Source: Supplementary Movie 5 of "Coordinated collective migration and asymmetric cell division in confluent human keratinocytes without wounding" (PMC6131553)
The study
The authors starve sheets of HaCaT cells, a human epidermal keratinocyte line, of serum, re-stimulate them with serum or epidermal growth factor (EGF), and follow cell movement and division by live imaging, without making a wound.

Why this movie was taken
It tests cell density when cell-to-cell adhesion is weakened by low calcium. HaCaT cells stably expressing mCherry-Histone H2B (nuclear label) were plated at different densities, starved of serum for 48 h, then given CNT-Prime medium with EGF and 0.07 mM calcium. Three columns, left to right: 2284, 730 and 188 cells/mm^2 (average over several wells at the start of the movie). Top row: transmitted light. Bottom row: labelled nuclei with particle tracking; magenta circles appear to mark detected nuclei and coloured lines their tracks; the line colour code is not given. Wells were filmed in parallel. The printed clock runs from 60 to 2044 min, about 16 min per frame (the file description says 32 min). No scale bar.

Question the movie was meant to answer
How do the speed and the paths of individual cells compare between densities, and over time, when cell-to-cell adhesion is weak?

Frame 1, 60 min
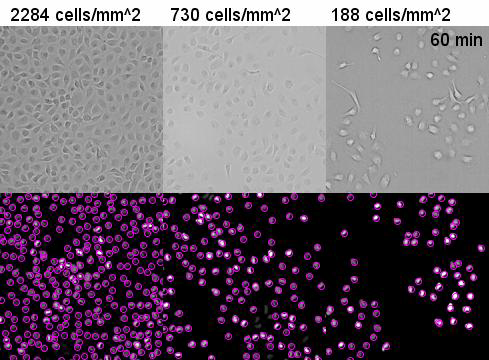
These are human epidermal keratinocytes, which normally form a sheet held together by E-cadherin junctions and desmosomes and anchored to the substrate by integrins. Cadherins need extracellular calcium, at roughly millimolar levels, to stiffen and bind partners on neighbouring cells, so 0.07 mM should leave contacts weak while integrin-based crawling still works. Serum starvation quiets growth signalling; EGF then activates its receptor, and in other work the ERK, PI3K and Rac pathways downstream drive protrusion, adhesion turnover and cell-cycle re-entry. The experiment asks whether crowding alone still shapes movement when neighbours can barely pull on one another.

At 60 min, the densest cells form a nearly continuous layer, yet their outlines remain individually distinct, consistent with loose junctions. At 730 cells/mm², flat cells lie apart with open substrate between them. The sparsest cells sit singly or in loose groups; most are compact, while a few extend long, thin processes, so some are already polarised or stretched. H2B marks nearly every cell's chromatin, but brighter nuclei alone do not prove mitosis, since rounded or dying cells can also look bright. No tracks have accumulated, so speed and direction cannot yet be judged. This is the starting arrangement, probably early in the EGF response.

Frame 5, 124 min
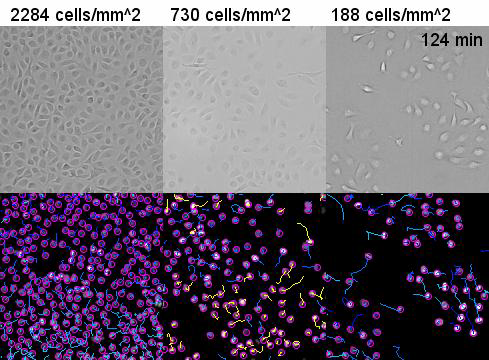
The keratinocytes are crawling at all three densities, so 0.07 mM calcium leaves motility working within about two hours on the clock. Isolated cells at 188 cells/mm² make some of the longest, straightest excursions into bare substrate, while others barely shift. Several have also changed from compact to pointed, or lost long processes, as expected when protrusion and rear retraction alternate, probably driven by EGF-activated Rac and myosin.

The two denser fields jump as one block between 60 and 76 min, which is a stage shift, so the long trails drawn there at first overstate the crawling. After the jump, nuclei at 730 and 2284 cells/mm² still move, about equally far by 124 min and roughly two-thirds as far as the sparse ones. Crowding therefore hardly separates the two denser fields yet; starved cells are probably still building up their motile response. At 730 cells/mm² neighbours head in different directions, while slight settling of the densest field hides any shared heading there.

In one sparse group, several neighbours share a similar heading; residual contact or a local cue could explain this, but coordination is unproven. I see no unambiguous division.

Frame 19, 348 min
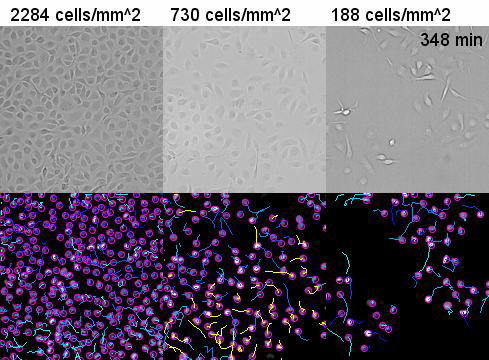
The keratinocytes are scattering more vigorously, most clearly at 730 cells/mm², where many trails are now longer than at 124 min and some cells have stretched into spindles. EGF signalling is probably strengthening the cycle of front protrusion and rear release. Neighbours still go different ways, as expected if weak cadherin contacts transmit little pull. The sparse cells also become more spindle-shaped, with some long runs beside nearly stationary cells. Their groups loosen and re-form elsewhere, so proximity does not hold them together. Nuclei in the densest layer still mostly move short distances, although longer, winding trails appear in places; neighbours probably block forward steps.

At least two sparse cells probably divide: one rounds up by 204 min and is a doublet by 236 min; another doublet, seen at 316 min, is flattening again by 348 min. Entry from quiescence usually takes much longer, so these cells were probably already in late cycle despite starvation.

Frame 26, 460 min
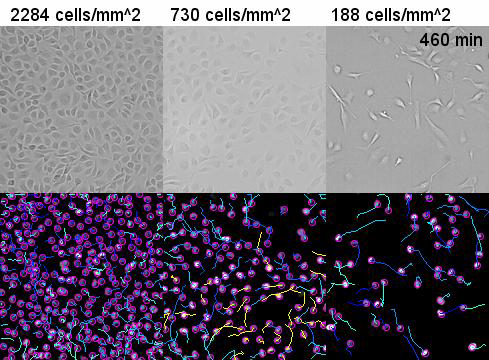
The sparse keratinocytes are now dispersing: between 348 and 460 min they cross the large bare area that separated their groups, leaving long, smoothly curved trails and a more even spread. Many have tapered, spindle or wedge-shaped bodies, as expected when one protrusive front dominates and the rear releases late. With little cadherin grip to hold groups together, persistent crawling alone could mix them; repulsion on contact may add to it, but I cannot isolate that here.

At 730 cells/mm², cells keep exchanging neighbours, and a cell-poor patch opens in the lower part of the field. Several long trails curve along its upper border from about 412 min. Cells may be following free space there, so neighbours are not everywhere independent, though tracking swaps could lengthen these paths. The densest layer stays closed, and its nuclei still make mostly short, winding moves without a common stream, which supports crowding as a limit on persistence.

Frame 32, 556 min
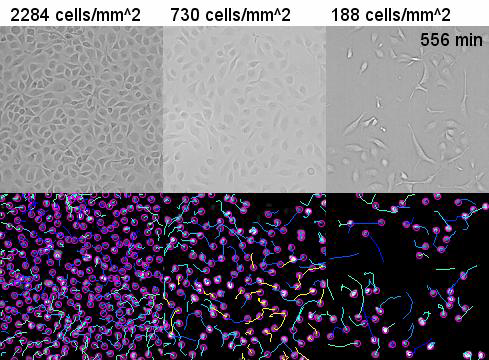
Keratinocytes at 730 cells/mm² have closed the cell-poor patch seen at 460 min, and a common bias is emerging as they do so. Individual cells crawl in from the patch borders without an advancing front, and by 556 min nuclei and kinked trails cross it. Across the field, though, more nuclei now head rightward and somewhat down than any other way, so movement is no longer purely random; free space, mutual steering or residual contact could each bias it. One cell near the patch's former side has rounded up at 556 min, perhaps for mitosis, but its fate is unknown.

The sparse cells keep making the longest runs, often as broad arcs, which suggests a polarised front that steers gradually. Two that are close at about 492 min part on diverging paths, and one leaves the field by 556 min. This fits weak adhesion and possibly contact repulsion. Cells now gather below a reopened bare area, so the even spread I noted at 460 min was transient.

The densest layer stays closed without a common stream. Its nuclei nevertheless travel about 40% farther in 96 min than at 348 min, in all parts of the field, so crowding slows the motile response without preventing it.

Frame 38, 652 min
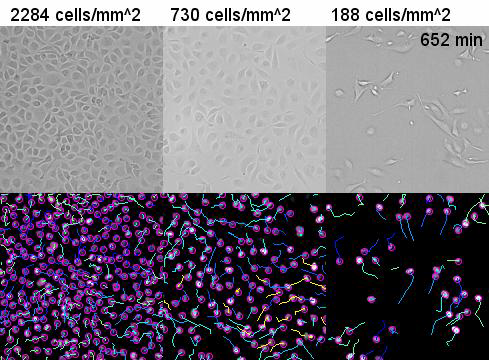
Sparse keratinocytes have recolonised the bare area that lay between their groups at 556 min, this time mostly by crawling up from the lower gathering, which thins as they leave. By 652 min many trails run roughly parallel toward the upper edge, and two neighbours travel side by side from about 604 min. Cells on the other side of the field head the opposite way and one flat cell stays put from 604 min, so stage drift is not the cause. Persistent polarity plus mutual guidance on contact could give such temporary alignment without strong cadherin pull, but chance remains possible.

At 730 cells/mm², the keratinocytes are becoming a loosely ordered stream: most nuclei lead rightward, angled down in the upper and lower-left parts and slightly up at the lower right. Individual trails still kink, so each cell seems to steer itself within a shared bias. The rounded cell noted at 556 min is gone by 572 min with no clear daughters, so a loose cell is as plausible as mitosis.

The densest layer stays closed, but its nuclei now cover more than one cell spacing in 96 min on straighter paths than at 348 min. Headings still differ across the field, so cells probably slip past one another without a common direction.

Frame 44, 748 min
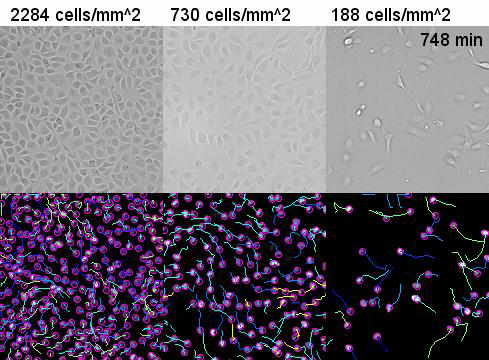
Sparse keratinocytes collide and then scatter, the clearest sign so far of repulsion on contact. Three neighbours crowd together by about 684 to 716 min, but by 732 min they separate and by 748 min trails fan out from their meeting point. A fourth cell approaching them turns sharply near the group and retreats. In other cells, contact can suppress Rac and activate Rho at the touching edge, moving protrusion elsewhere; weak cadherin grip would make release easier. Independent turning remains possible. Other cells steadily leave the lower gathering and re-enter its neighbouring space, while the side-by-side pair appears to exit together across the upper edge, so meetings do not always end in separation. One bright, rounded cell at 748 min is not clearly dividing.

At 730 cells/mm², neighbours now move together: long, smooth trails fan from the upper left, rightward across the upper field and downward on the lower left. Adjacent nuclei usually share a heading although bodies stay separate, so strong junctions are not required for such order; shape-based steering is plausible. A bare area opens behind the departing cells at the lower left.

The densest layer stays closed; some cells are elongated and longer trails recur locally, suggesting that they squeeze between neighbours despite crowding.

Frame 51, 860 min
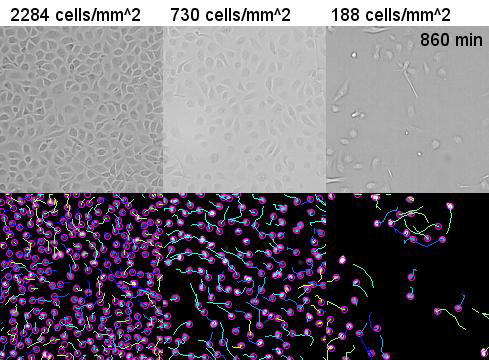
Sparse keratinocytes gather again without building a sheet, so encounters do not always end in the scattering I described at 748 min. From about 796 min, several meet near the upper edge; by 844 to 860 min their trails curve and cross within one small region while the bodies stay separate. Weak residual contact may hold them briefly, or polarised cells may simply keep turning there. One has a long, thin tail at 860 min, as expected when the front advances before rear adhesions release. Others leave across the field edges, so the central bare area widens. A bright, paired body in the lower group at 860 min could be a division, but its fate is unresolved.

At 730 cells/mm², the shared rightward and downward stream noted at 748 min continues, strongest on the left, where trails run as parallel arcs; cells near the upper right are slower and less ordered. Order that lasts this long under weak junctions favours steering by neighbours over chance.

The densest layer stays closed. Its nuclei keep moving about 1.2 cell spacings in 96 min, much as at 748 min, while local groups begin to share headings: leftward and down at the lower left, down near the top. Crowding thus still permits sustained slippage.

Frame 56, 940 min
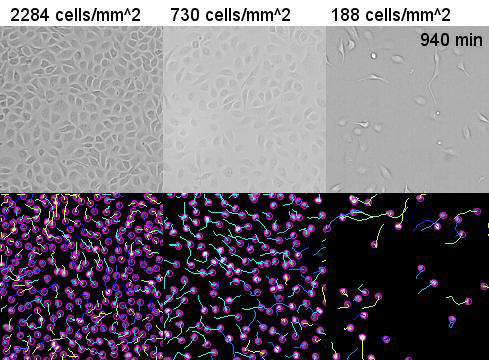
The sparse keratinocytes break up their upper gathering again, so those contacts were temporary. By 940 min its cells have separated, several leaving long trails in diverging directions, while others collect loosely in the mid-left of the field. The long-tailed cell crawls away from its 860 min position yet still trails a thin process at 940 min, so rear release lags behind the front for over an hour. Integrin adhesions that resist calpain- or myosin-driven detachment could explain this. The paired body noted at 860 min remains unresolved, because other cells move in beside it.

At 730 cells/mm², the rightward stream persists, with shared headings in both the upper and lower left, so this alignment outlasts a chance encounter; shape-based contact guidance is a plausible cause. Cells also enter a small gap at the lower left, mostly by 908 min, without a coherent front.

The densest layer remains closed but is now mobile and partly ordered. Nuclei cover about 1.3 cell spacings in 96 min, and cells across the upper half descend together while those at the lower left turn leftward. Tightly packed cells with weak cadherin grip can therefore flow past others; steric steering is likely, and residual adhesion may add to it.

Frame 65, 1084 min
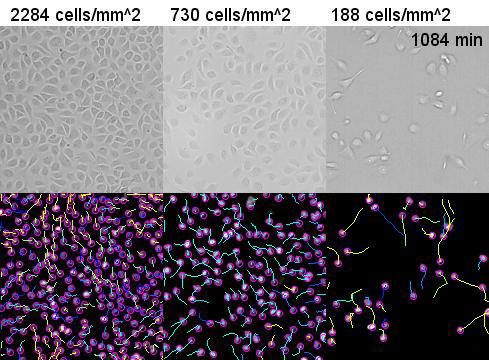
Keratinocytes in the densest layer sustain their fastest movement of the film so far, about 1.3 cell spacings in 96 min on nearly straight paths. The upper half streams downward and parts below, leftward on one side and toward the lower right on the other. The layer stays closed, so its cells probably slip past one another by brief contact remodelling, which weak cadherin grip would ease. Crowding therefore limits movement without fixing cells in place. Because different parts flow different ways, stage drift cannot be the cause.

At 730 cells/mm², the long, diagonal rightward paths continue through the interval with similar speed and alignment, strongest in the upper right and weaker below. A cell-poor patch opens at the lower left as neighbours move away from it, as expected when departing cells do not pull others along.

Sparse cells pack into the mid-left group by about 1036 min, then loosen by 1084 min, while others descend from the upper edge on long runs. No very long tail remains where one cell trailed its process at 940 min, so its rear has probably released.

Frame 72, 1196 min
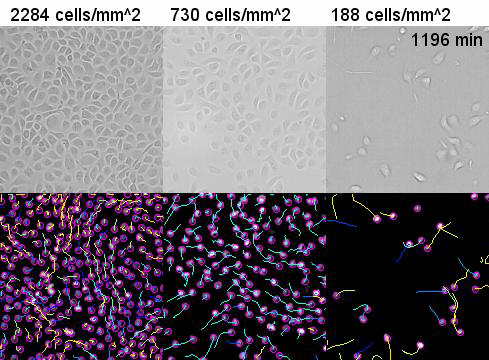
Sparse keratinocytes empty one gathering and build another. The mid-left group thins as its cells crawl down and away, while separate cells converge on the opposite side, one running straight in from the central bare area; by 1196 min several bodies lie close but distinct. Nearer the upper edge, cells arrive from opposing directions and meet. With weak cadherin grip, groups probably reflect crossing paths and brief contact more than stable cohesion. A fine, straight strand without an obvious cell body remains at 1196 min, probably a membrane tail or retraction fibre left by incomplete rear release.

At 730 cells/mm², the rightward stream persists with a split: upper cells angle down, while those at the lower left turn slightly upward, so paths converge toward the right-centre. Cells also enter the lower-left patch, which stays thinly populated.

The densest layer remains closed, and its descending stream spreads: by 1196 min most of the field heads downward, including the lower-left cells that had turned leftward at 1084 min. Mutual guidance by crowded, elongated neighbours is plausible, although weak residual adhesion could contribute.

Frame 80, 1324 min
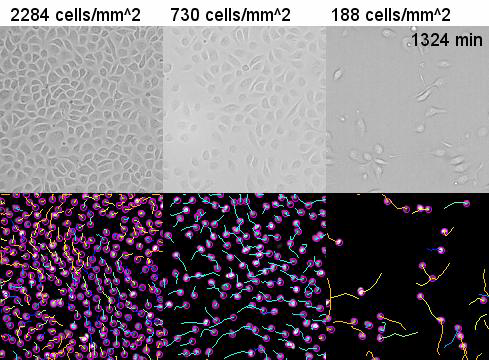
Sparse keratinocytes swap one loose gathering for another while remaining single, highly polarised crawlers. One runs down from near the upper edge, trailing a long thin tail at 1260 min, then sheds most of it and reaches the mid-left by 1324 min. Others enter the lower-left group from opposite sides, while the opposite gathering thins. Near the upper centre, two spindle-shaped cells meet and overlap, yet stay distinct. Slow integrin release at the rear probably makes the tails; weak cadherin grip would let contacts form without building a sheet.

At 730 cells/mm², alignment tightens and flattens: lower trails run nearly horizontal by about 1276 min, with nuclei leading rightward, while headings at the upper left are more mixed. Their leading nuclei mostly point away from the lower-left patch, which stays cell-poor.

The densest layer remains closed and keeps flowing downward, most uniformly at the upper left and lower right, at slightly lower speed than at 1084 min. This heading, first clear across its upper half at 940 min, has lasted more than six hours, so steric guidance or residual adhesion among neighbours is more plausible than chance meetings.

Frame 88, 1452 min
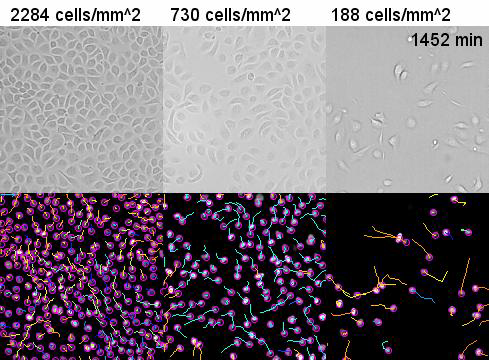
Keratinocytes at 730 cells/mm² fill one space while opening another. From about 1372 min, many at the upper left crawl downward, so the near-horizontal order of 1324 min bends there, while cells in the lower field still lead rightward. Nuclei enter the long-lasting lower-left patch, while a bare gap widens above them from about 1404 min. With little cadherin grip to pull rear neighbours along, cells moving apart probably leave such holes until others wander in.

Sparse cells converge on the mid-left from opposite sides, yet most bodies stay distinct. The overlapping spindles of 1324 min separate, one drawing out a very long tail by 1388 min, as expected if its rear releases late. A bright pair to the upper left persists from about 1404 min; it could be dividing, but two incoming trails favour a meeting.

The densest layer stays closed and still streams downward in every part of the field, with the lower right the fastest and turning diagonally toward the lower right. Its neighbours agree in heading about as well as at 1324 min, so the guidance is long-lived even while its axis drifts locally.

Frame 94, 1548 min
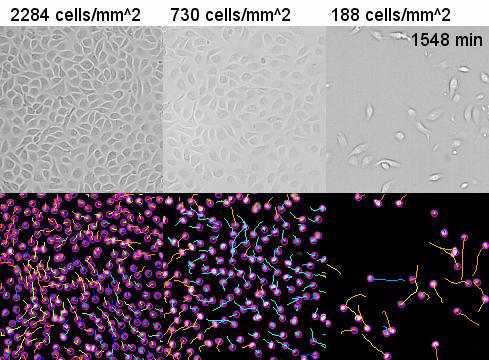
Keratinocytes at 730 cells/mm² close both openings seen at 1452 min and spread more evenly, showing again that weakly joined cells can refill space without a coherent front. Nuclei enter the upper-left gap from several sides and mostly fill it by about 1516 min, while others cross from the left edge into the lower-left patch. By 1548 min the single rightward order has split into domains: upper-right cells head steeply down, lower-left cells climb rightward and the upper left is the most mixed. Each domain is ordered inside, so steering seems to act between near neighbours more than across the field.

Sparse cells leave the upper left nearly bare and cluster loosely on the opposite side. The bright pair noted at 1452 min travels there as a unit, which weakens my view of a brief meeting: residual adhesion or one binucleate cell is also possible. Another cell runs the opposite way, almost straight into bare substrate from about 1500 min, as expected of a stable single front.

The densest layer stays closed and still flows downward, slowing somewhat in its upper half, while the lower right holds the tightest shared heading, diagonally down and to the right.

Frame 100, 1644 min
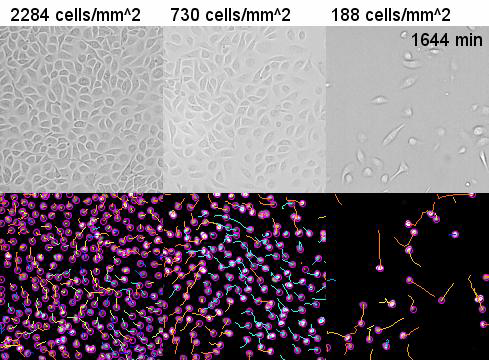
Keratinocytes at 730 cells/mm² sharpen their collective order without strong cadherin grip. The domains of 1548 min strengthen by about 1596 to 1612 min: diagonal trails through the centre and right lead toward the lower right, and this persists at 1644 min. Cells at the lower left climb rightward on a differently tilted axis, so the field holds neighbouring domains whose paths converge toward the right. Mutual steering by crowded, polarised cells is plausible; residual adhesion remains possible.

The sparse, nearly straight runner noted at 1548 min continues out of the field by about 1612 min. Others descend from the upper edge on long paths: one keeps a straight course, while another makes a V-shaped turn as a cell arrives from below, consistent with contact repulsion but not proof of it. Several bodies settle loosely at the lower left, still distinct.

The densest layer stays closed and is slowing in its upper half, where headings differ more. Its lower right keeps a strong shared diagonal heading at nearly its earlier pace, so order there outlasts the general slowdown.

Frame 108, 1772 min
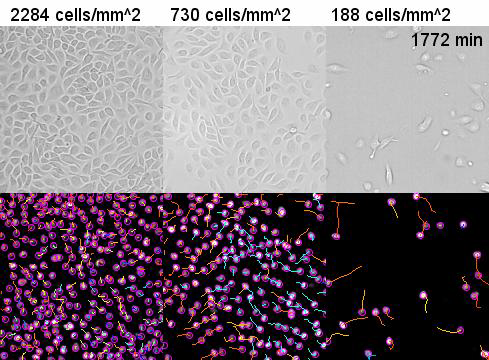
The keratinocytes at 730 cells/mm² keep their neighbouring domains of alignment for a further two hours: many central and right-hand nuclei still lead toward the lower right, while trails on the left keep a differently tilted axis. As cells move off, a cell-poor gap widens near the upper right, clearest from about 1756 min. Mutual steering could sustain the shared headings, while weak junctions let cells separate without drawing rear neighbours along. One bright, rounded cell at 1772 min could be mitotic or detaching.

One sparse cell crosses the bare centre to the left edge between about 1660 and 1772 min, curving only slightly, so its front stays stable. Another runs along the upper edge, then turns almost at right angles by 1756 min with no neighbour visible nearby. Polarity can probably reset without contact, so sharp turns alone are weak evidence for repulsion. The lower-left group thins, though a few elongated cells touch.

The densest layer stays closed and slows further, to well under one cell spacing in 96 min, although most nuclei still lead downward. Its nuclear count has hardly changed since the start, so extra crowding does not explain the slowdown; fading EGF signalling or firmer adhesion could.

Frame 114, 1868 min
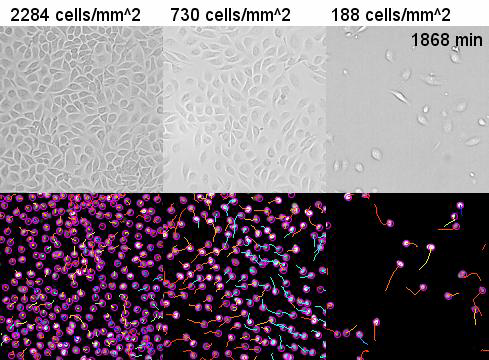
Sparse keratinocytes at the lower left leave their loose contacts and disperse upward into bare substrate. Two travel close together from about 1788 min, then part: by 1868 min one is spindle-shaped and still climbing, while the other makes a V-shaped turn and lags behind. Weak cadherin grip probably lets them separate, but their shared early course leaves brief contact guidance or similar polarity open. A third cell climbs past them, and another enters from the upper edge.

At 730 cells/mm², order persists but bends: the domains stay tilted against each other, upper-left cells climbing rightward and lower-right cells still descending, while those at the upper right turn from diagonal to nearly horizontal. Rightward movement is what all of them share. Several cells near the right edge head up into the gap noted at 1772 min, which they only partly fill. Another thin patch opens at the upper left from about 1836 min, so loosely joined cells again open one space while entering another.

The densest layer stays closed and slows again, with weaker downward order. Speed and alignment decline together, as expected if steering depends on cells actively pushing past neighbours.

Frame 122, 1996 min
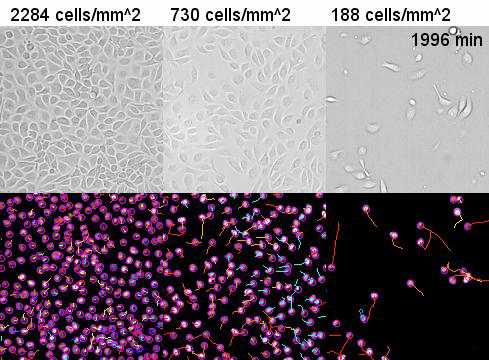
Keratinocytes at 730 cells/mm² slow down but keep their shared rightward heading: trails shorten from about 1932 min, yet at 1996 min most nuclei on the right still lead rightward or slightly down. A minority point up or down, and order is weakest at the upper left. The aligned domains therefore outlast the fall in speed, so steering between neighbours does not need the fastest crawling. Cells populate the right-hand gap more evenly, while the upper-left patch widens and only scattered nuclei enter it. This repeats the exchange of one opening for another, as expected when weak junctions transmit little pull.

Sparse cells regroup. Several converge near the right edge from about 1948 min, one from outside the field; by 1996 min three or four elongated bodies touch, one with a long thin process, yet stay distinct. Another runs almost straight down along the left edge, and others reassemble the lower-left group, so its dispersal was brief.

The densest layer stays closed with short paths, under half a cell spacing in 96 min. A few rounded, bright bodies at 1996 min could be mitotic or detaching.

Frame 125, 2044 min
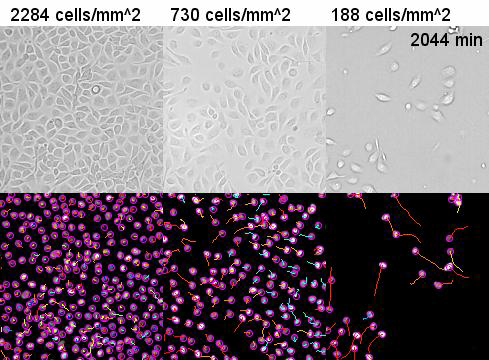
Sparse keratinocytes break up the right-hand cluster within about 50 min, as expected when contacts grip weakly. The cell with the long process leaves as a spindle toward the upper left by 2028 min, others spread along diverging paths, and one outsider turns back toward them, so contact does not repel every cell. The left-edge runner keeps descending while the lower-left group climbs to meet it.

At 730 cells/mm², cells on the right keep leading rightward, though more slowly, and order stays weak at the upper left, where the patch remains thinly populated. One rounded body becomes a doublet between 2028 and 2044 min, a probable division, though its daughters are not followed.

The densest layer stays closed, its nuclei moving about a third as far as near 1084 min; its most conspicuous rounded cell persists undivided, so it may be loosely attached.

Over the whole movie, free space favoured long, unaligned runs, while both denser fields developed streams lasting many hours. Crowding lowered speed but did not prevent order or straight paths. Steric blocking and contact guidance even with weak cadherin grip probably explain much of this, but residual adhesion is not excluded.

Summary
HaCaT keratinocytes crawl by extending an integrin-anchored front and releasing the rear, a cycle that EGF receptor signalling probably drives here. At 0.07 mM calcium, cadherins should grip weakly; in mouse keratinocytes low calcium gives little junctional E-cadherin and weak collective movement (PMC8307614). Cells at all densities were moving by 124 min. Sparse cells became spindle-shaped by 348 min, dispersed by 460 min and then kept gathering and separating to 2044 min, without building a sheet or sharing a lasting direction. At 730 cells/mm², movement strengthened by 348 min, a rightward bias emerged by about 556 min, and neighbours streamed together from about 700 min to the end. The stream bent and split into domains near 1548 min and slowed late, while gaps opened and refilled without a coherent front. The densest layer stayed closed, sped up until about 940 min, and streamed downward, first in its upper half and by 1196 min across most of the field. It slowed from about 1550 min and was nearly still by 2044 min. Steric blocking and contact guidance could explain much of this; residual adhesion is not excluded.

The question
The movie answers this for one field per density. Following nuclei for 96 min, typical displacements for sparse, middle and densest fields stand at about 2 : 1.6 : 1 between 156 and 400 min, 2 : 1.5 : 1 between 1000 and 1300 min, and 5 : 3 : 1 after 1850 min. Crowding therefore lowers speed throughout, most strongly at the end. Paths do not become more tortuous with crowding: after about 900 min those in both denser fields are nearly straight until the densest layer slows, and neighbours share headings, whereas sparse cells run far but in unrelated directions. The densest layer slows while its nuclear count stays near 220, so added crowding is not the cause. The fields shown differ less than their labels: about 240, 120 and 63 nuclei at the start. A stage shift between 60 and 76 min inflates early trails in the two denser fields. There is no scale bar, so absolute speeds are not given, and fast sparse cells are the hardest to follow.

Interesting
First, both denser fields stream for many hours despite low calcium. In the same study's calcium series (Supplementary Movie 4), cells a few spacings apart move almost in unison at 1.12 mM (heading correlation above 0.9 from about 700 min), but hardly at 0.07 mM until late. By the same measure the densest field here reaches about 0.55 near 1276 to 1564 min, so calcium strongly extends coordination but is not needed for all of it. I am confident of the streaming, less of its cause. Blocking or depleting E-cadherin while measuring velocity correlation and cell-shape order would test for residual adhesion.

Second, some sparse cells keep thin tails for over an hour, and a strand without an obvious body remains at 1196 min. Slow integrin release could limit their speed. I am confident of the tails, unsure of the mechanism. Imaging paxillin while inhibiting calpain or myosin would test it.

Third, the sparse field falls from about 63 to 20 to 25 nuclei, mostly by about 830 min, despite EGF and probable divisions, while the densest count is stable and the middle one rises slightly. Emigration from the field, detachment or limited proliferation could explain this; I have low confidence in choosing. Whole-well counts with EdU labelling and a death marker would separate them.

